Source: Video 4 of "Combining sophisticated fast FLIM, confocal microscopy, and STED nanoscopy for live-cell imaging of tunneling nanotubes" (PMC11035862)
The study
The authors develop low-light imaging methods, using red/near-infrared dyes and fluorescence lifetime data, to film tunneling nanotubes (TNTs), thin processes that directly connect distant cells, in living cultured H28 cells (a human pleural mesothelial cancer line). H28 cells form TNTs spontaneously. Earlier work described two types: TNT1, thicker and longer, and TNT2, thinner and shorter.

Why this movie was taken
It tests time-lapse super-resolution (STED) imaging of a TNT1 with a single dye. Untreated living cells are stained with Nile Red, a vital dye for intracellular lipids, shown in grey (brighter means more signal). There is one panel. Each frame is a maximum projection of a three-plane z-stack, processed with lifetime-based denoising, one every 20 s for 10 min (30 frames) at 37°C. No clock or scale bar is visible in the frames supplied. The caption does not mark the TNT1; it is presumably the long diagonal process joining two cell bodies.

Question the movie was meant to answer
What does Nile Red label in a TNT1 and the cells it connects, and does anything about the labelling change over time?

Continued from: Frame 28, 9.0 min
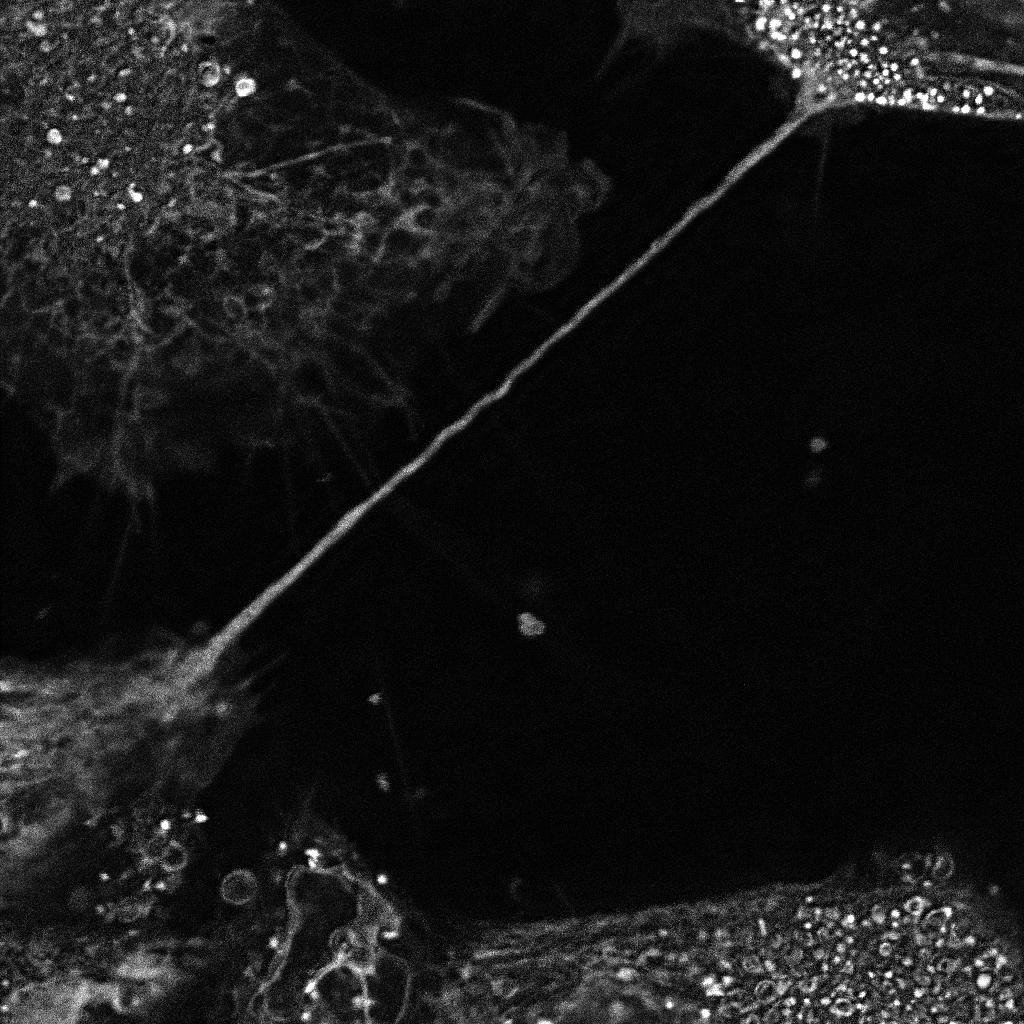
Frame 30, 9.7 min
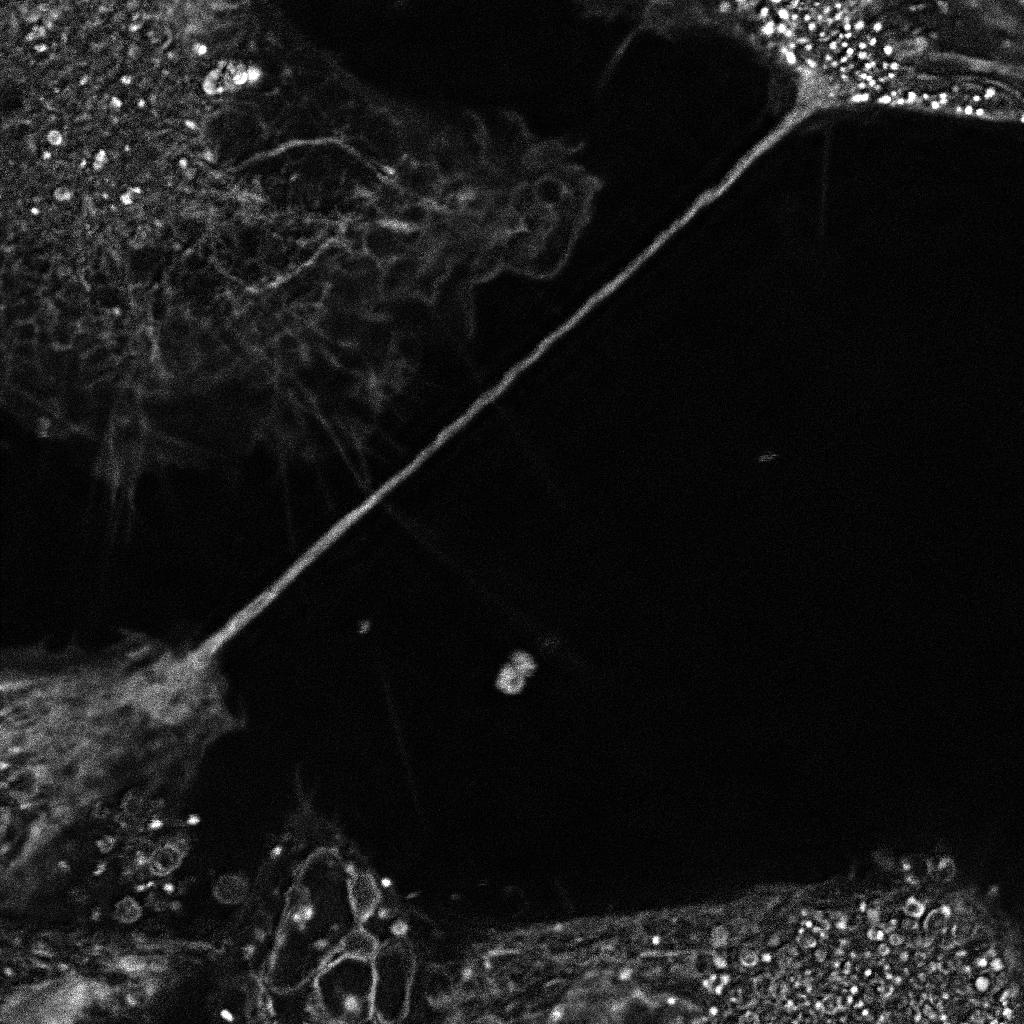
The TNT1 ends the movie as an intact, tensed bridge with a continuous Nile Red lining. Its shaft straightens slightly, the lower swelling stays blended into the taper, and no droplet visibly leaves the upper cell's cluster. Over these ten minutes the dye therefore reports a lasting membrane lining, with droplets confined to the cell bodies, but not a static one: bulges and bends crept outward from mid-tube toward both cells, and the mid-shaft signal ends roughly a sixth above where it began.

At the lower mouth, the spiked veil collapses to a beaded edge by 9.3 min, then a small pointed lobe, while the tube's root hardly shifts. This again suggests separate anchorage.

The vacuole-filled cell's crumpled compartments round up again, so deformation or a changed imaged plane now fits better than lasting volume loss. The neighbour's straight strand bows into an arch and a second appears, suiting flexible ER tubules or long mitochondria, and its bright vesicles cluster.

A faint thread from that neighbour still meets the TNT1 and continues beyond it, as such threads have since the start, so it probably crosses or adheres to the tube.

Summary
Two H28 cells stay joined throughout by one taut membrane bridge, presumably the TNT1, so neither its formation nor its loss is seen. Nile Red lines the shaft continuously, about twice as strongly near the lower cell as mid-tube, while bright, droplet-like bodies crowd the upper cell beside the tube's mouth. The lining is not static. A swelling on the lower shaft creeps fairly steadily into the lower cell's taper (0 to 5 min), a knob sharpening behind it (2.0 to 2.3 min). A second bump leaves a thread crossing after 4.0 min and follows. A new knob forms at 6.7 min and shows a bright point at 8.0 min. Bends and a brighter stretch in the upper half move the other way, toward the upper cell, while the middle hardly moves.

The lower mouth's veil repeatedly spreads and collapses, probably through actin turnover, while the tube's root stays nearly fixed. The upper mouth slides with its cell's margin toward the neighbouring cell, by about 8% of the tube's length, so the bridge tilts more steeply and shortens by about 4%. The shaft is a little straighter by 9.7 min. The neighbour's edge cycles between ruffles, lobes and points, and its reticulum, probably ER, rearranges throughout.

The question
The movie answers this partly. Nile Red labels the TNT1 as a continuous lining in every frame, most likely plasma membrane plus any internal membrane. In the cells it labels bright droplet-like bodies, ring-shaped vesicles, vacuole rims and reticulum. Two things change. Mid-shaft signal rises by roughly 15 to 20%, mostly over the first 7 min, though the cells do not brighten overall; more membrane per length or a shift into the imaged planes could explain it. Local bulges travel outward. No droplet visibly enters. One dye, 20 s intervals and projection cannot separate vesicle cargo from a membrane bulge, or exclude fast or dim traffic.

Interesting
1. Features diverge from mid-tube: about 2% of the tube's length per minute toward the lower cell, and roughly half that or less toward the upper. The tube shortens slightly meanwhile, so simple stretching does not explain it. Actin flowing back into each cell, or a twisting core, might; filopodia do both (PMC8960877), and some TNTs bundle actin of opposite polarity (PMC13237313). I am confident of the motion, not the cause. Actin and membrane labels imaged together, with photobleached marks and actin or myosin inhibitors, would test it.

2. Droplet-like bodies pack against the upper mouth yet none is seen to enter. In endothelial cells, Nile Red-stained lipid droplets do travel in TNTs (PMC4476149), so nanotubes as such need not exclude them. Size, missing motor attachment or a barrier could, or ten minutes may be too short. Active exclusion is a guess. Longer imaging with neutral-lipid and tubulin labels, with and without nocodazole, would help.

3. Faint threads from the neighbour cross the TNT1, and one joins a junction in the gap that is present from 0.0 min, becomes three-armed by 5.0 min and comes apart between 7.0 and 7.7 min, when the thread swings free. The swing suggests it was under load. Whether threads adhere to the TNT1 or merely pass over it is unclear; finer z-stacks, correlative electron microscopy and cutting single threads could decide.

